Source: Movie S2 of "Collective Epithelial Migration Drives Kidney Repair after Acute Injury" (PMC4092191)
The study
The authors use a 405 nm confocal laser to injure a short length (usually 20-100 µm) of the GFP-expressing pronephric (larval kidney) tubule in living, anaesthetised zebrafish, then film what follows. They ask what part cell migration, cell proliferation and changes in cell identity play in the response to acute kidney injury.

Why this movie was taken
It is one of several time-lapse recordings of laser-injured tubules at different ages and in different tubule regions. This fish is 2.5 days old, from the ET33d10 line, which expresses GFP in kidney tubule (green); a figure with the same line and age gives the region as proximal tubule. The laser also bleaches GFP, so lost green can mean bleaching or cell death. Single panel; each frame is a flattened confocal stack, 10 min apart. The caption says 17 frames, the file has 18. There is no clock or scale bar, and the delay after laser treatment is not stated. The paper does not identify the round green objects outside the tubule.

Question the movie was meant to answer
What does the tubule epithelium next to the injured segment do over the following hours, if anything?

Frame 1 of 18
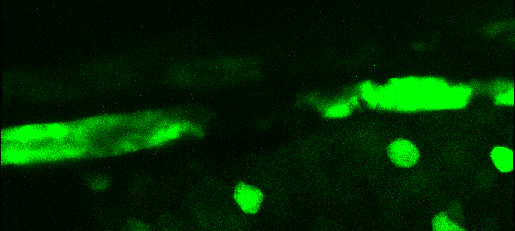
The pronephric tubule is a tube of polarised epithelium, one cell thick, wrapped around a lumen. At 2.5 days its proximal cells are known from other work to take up solutes and protein from the filtrate through a brush border, while cilia help drive fluid toward the cloaca. Tight and adherens junctions hold the cells in a continuous sheet, so killing a short segment breaks both the barrier and the flow path, and gives the cells on either side a free edge. The experiment asks whether those neighbours stay put, migrate, divide or change identity.

Here the GFP-expressing epithelium is already interrupted. On one side, the tubule keeps two brighter walls flanking a dimmer core, probably its lumen, and tapers to a weak tip at the gap. On the other, a very bright, compact stretch ends in a thin, ragged strand facing the injury; its signal is saturated, so any lumen there is hidden. A second, dimmer break lies farther along this side.

The dark stretch could contain dead cells, or living cells whose GFP was bleached; this frame cannot separate them. The ragged strand may be damaged cells or an early protrusion. The rounded GFP-positive cells outside the tubule are unidentified, possibly skin cells.

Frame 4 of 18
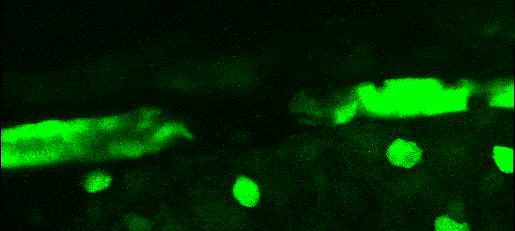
Over these 30 minutes, the cut ends remodel and the gap first widens, then narrows back to about its starting width. At the less bright end, the weak tip is lost within about 10 minutes and the margin becomes blunter. The epithelium behind it also slides away from the injury, by about a quarter of the tubule's width, so this end retreats as tissue and does not just lose debris. Recoil after the cut or migration already under way could explain that. The margin then splits into two lobes, and by now one lobe carries a short, pointed process aimed into the gap. This suggests that a living edge cell has begun to probe the free space, although one process is not yet migration.

Across the gap, the bright part of the ragged strand shortens toward the intact stretch, while a dim, rounded body with a darker interior appears at its outer end. Retraction of injured cells plus a swelling, dying cell would explain this; a bleached survivor or a phagocyte carrying GFP debris is also possible. The shortening weakens the idea that this strand was an early protrusion. The very bright epithelium behind it has barely moved, with no clear collective advance yet.

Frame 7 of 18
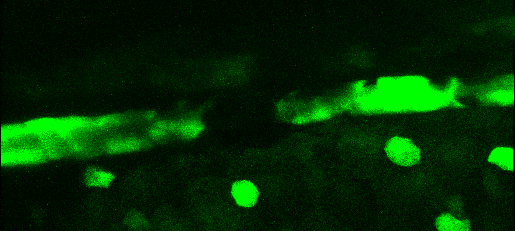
The epithelium on both sides of the injury is now advancing, narrowing the gap by about a third in 30 minutes. At the less bright end, the pointed process broadens into a blunt lobe that moves forward, and finer, dim processes then reach out beside it. The tubule behind this lobe still slips slightly the other way, so the edge advances by stretching out from its own tissue. This looks like actin-driven protrusion by edge cells, though actin is not labelled.

Across the gap, the strand now lengthens toward the injury, and GFP-positive material fills the region of the dim, rounded body. This weakens my earlier reading of a dying cell at a retracting edge; living cells, perhaps partly bleached, fit better.

The very bright stretch behind it also shifts toward the gap, but only about half as far as the strand's tip, so the front leads and the followers lag. The rounded cell beside it barely moves, so drift of the whole field is unlikely; dim GFP-positive tissue running alongside the tubule creeps the same way, so a small part of the shift may be shared by deeper tissue. The bright stretch's rear edge becomes forked, as if pulled while still attached behind. Cells therefore probably move as a connected sheet, by crawling, by being pulled, or both. No division is visible, so movement and stretching suffice to explain this narrowing.

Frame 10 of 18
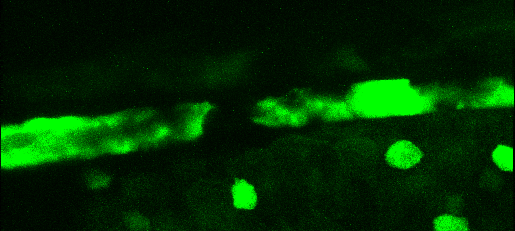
The gap keeps closing at about the same pace, losing nearly half of its remaining width, and most of the movement comes from the very bright side. Its leading strand advances steadily, and the bright stretch behind, which lagged before, now travels nearly as far in the same direction. The rounded cell beside it stays nearly in place, which strengthens the case for connected, collective migration. Dim tissue alongside the tubule also moves this way, though less than half to about half as far, so some of the travel may be shared with deeper tissue or reflect migration that was already under way.

Behind the bright stretch, the forked rear arms thin and disappear within about 20 minutes, which suggests attachments released or retracted. A dim GFP-positive link to the more distant tubule lengthens, probably as trailing cells stretch, so the second break may not be a complete separation. The near end of that distant tubule also creeps toward the injury, so the movement extends beyond the second break.

The opposite epithelium advances little. Its lobe and fine processes consolidate into a broader front across most of the tubule's width, perhaps as edge cells spread and align. Neither margin shows a recognisable division, and the ends have not yet met.

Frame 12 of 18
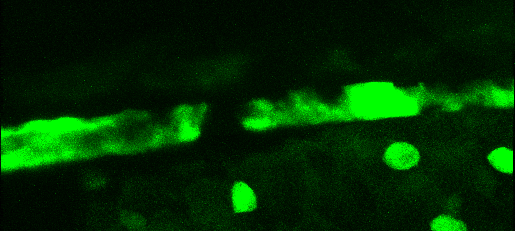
The two fronts now behave differently: the very bright side keeps migrating, while the opposite edge stalls. The bright stretch and its leading strand move together toward the injury by similar distances, farther than the rounded cells outside the tubule, so connected migration continues. Dim tissue beside the tubule shifts the same way by half as much or more, so part of this step is probably shared by deeper tissue. The bright stretch tapers less at its rear, which suggests the trailing end is being drawn in while the dim link behind it stays extended. Within that link, a small GFP-positive cell or fragment brightens and moves the same way, so the link may contain trailing cells.

At the strand's tip, the lower of two lobes takes the lead and becomes thicker and brighter. A leading cell may be gathering its body behind its protrusion; new GFP synthesis is not needed to explain this.

The opposite epithelium loses ground slightly: its pointed corner pulls back, mostly in the last 10 minutes, and GFP-positive material rounds up at the lower edge. The tubule behind also slips a little away from the gap, so contractile edge cells, a released attachment or a pull from behind could do this. The retreat offsets most of the gain, so the shortest gap is only slightly smaller and still open.

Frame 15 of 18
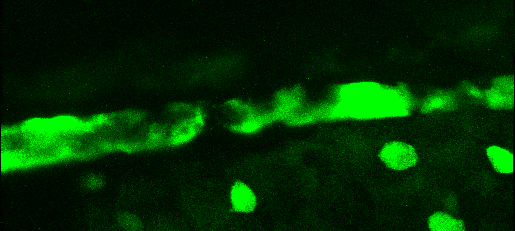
The very bright side does nearly all the advancing, and the shortest gap shrinks by about two-fifths in 30 minutes, mostly in the last 10, though I cannot see a firm junction yet. At its leading end, the upper lobe first sharpens into a thin process, then the lower lobe extends another, leaving a two-pronged front around a darker space. These could be crawling protrusions of one or two edge cells, or the walls of an opening lumen; without membrane or polarity markers, I favour protrusions.

This front and the bright stretch behind it advance by nearly the same distance, so the strand hardly lengthens; front and followers move as a unit, with only a slight waist behind the leading lobes. Dim tissue alongside again shifts the same way, so not all of the travel need be a response to injury. Behind the bright stretch, the link thins on both sides of a GFP-positive cell or fragment, yet this object moves forward too and begins to catch up with the bright stretch. Trailing cells therefore probably follow, even if contact is thin.

The opposite edge holds its place while the tubule behind it slides slightly farther from the gap, so the cells between probably stretch. Its end rounds into a curved, brighter rim, perhaps edge cells reshaping under tension. No division is recognisable.

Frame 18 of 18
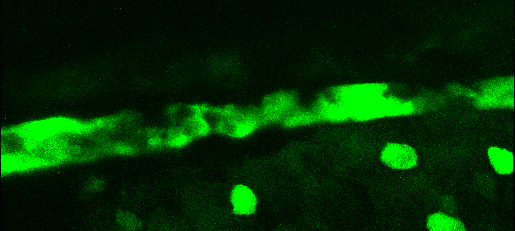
The two fronts now meet, apparently closing the injury gap with GFP-positive epithelium. The previously stalled edge contributes: it sends a faint process along the upper side, then bulges forward. Opposite it, the space between the two prongs fills with GFP-positive material, favouring protrusions by edge cells over walls of an opening lumen. In the last 10 minutes a continuous bridge forms along the upper side, with fainter contact below, enclosing a small dark space. Cadherin adhesion probably follows such contact, but a flattened stack could show overlapping cells as joined, and neither sealed junctions nor a continuous lumen can be seen.

Behind the front, the bright stretch slows as the ends come together, while the strand's tip still advances, so the last part of the gap is closed mainly by edge cells extending. Contact may be slowing the followers, although this is only a coincidence in time. The stretch's rear becomes notched and tapered, as if cells are stretching or shifting past each other. The separate trailing cell or fragment joins this rear, so contact there is firmer than it looked, but it then spreads and dims, and the link from it to the distant tubule stays thin. With no recognisable division throughout, migration and stretching are enough to explain the closure.

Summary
The pronephric tubule depends on a continuous epithelium to hold its lumen and carry filtrate. Here that sheet is interrupted, and its living edges rebuild continuity by moving. Times count from the first frame, an unknown delay after injury.

From 0 to 30 minutes, the cut ends remodel and the gap shows no net closure: the less bright end pulls back as tissue, weak or ragged ends shorten and one edge extends a pointed process. By 60 minutes both sides advance, the strand's tip ahead of the bright stretch behind it. From 60 to 90 minutes closure continues at about the same pace, now mainly because the very bright side moves as a connected group while its forked rear arms disappear. Around 110 minutes the opposite edge slips back slightly. By 140 minutes the advancing front carries two prongs, with front and followers moving together.

Between 140 and 170 minutes the previously stalled edge bulges forward and the fronts meet, while the bright stretch slows. Edge-cell crawling, with followers pulled through cell contacts, probably drives this, but neither actin nor junctions are labelled. Barrier and flow may still be broken.

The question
The epithelium beside the injury migrates into the gap and stretches, restoring apparent GFP-positive continuity within 170 minutes of filming. Frames 1, 7, 10, 15 and 18 show successive narrowing and contact. The bright stretch travels more than a tubule's width, roughly ten times as far as the rounded cells outside the tubule. Those cells may be superficial, however, and dim deeper tissue moves the same way by roughly a third to two-thirds as much. Shared movement may therefore add to the bright side's travel, but it cannot close the gap, because the two ends approach each other.

The movie answers the question clearly for movement, but only partly overall. No division is recognisable, yet without a nuclear marker a division could be missed, and later proliferation falls outside the recording. Bleached survivors may contribute to the bridge, cell identity is not reported, and one fish without an uninjured control cannot show how much migration the injury caused.

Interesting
1. The two sides close the gap differently. The bright side travels toward it, while the opposite edge roughly holds its place as the tubule behind it slides away by about half a tubule's width, so that side probably contributes by stretching. The shared direction may be the normal migration toward the glomerulus, which depends on flow (PMC3399848), or tissue drift; the fish's orientation is not given. Repair itself proceeds largely without flow in other laser-injured tubules, and distant cells there keep their normal direction (PMC6131511). Injuring tubules of known orientation and subtracting the movement of uninjured tubules in the same fish would separate these.

2. Repair may strain tissue behind the front. The rear arms vanish by frame 10, and the link to the distant tubule lengthens and thins. A trailing cell or fragment joins the bright stretch's rear by frame 18, yet the link beyond it remains thin. The distant tubule's near end also creeps toward the injury. I am fairly sure of the thinning; tension is a guess. Membrane labelling would show whether cells stay joined, and laser cuts with recoil measurements would test tension.

3. A small dark space lies within the new bridge in frame 18. It could be a lumen reforming, a hole or a dim cell; my confidence is low. In another study of zebrafish pronephros, an 80 µm laser gap was bridged in about 2 hours but the tubule was open again only by 4.5 hours (PMC9455417), so a lumen may reform after this movie ends. Apical and tight-junction markers, plus filtered fluorescent dextran, would show whether polarity, sealing and flow return.

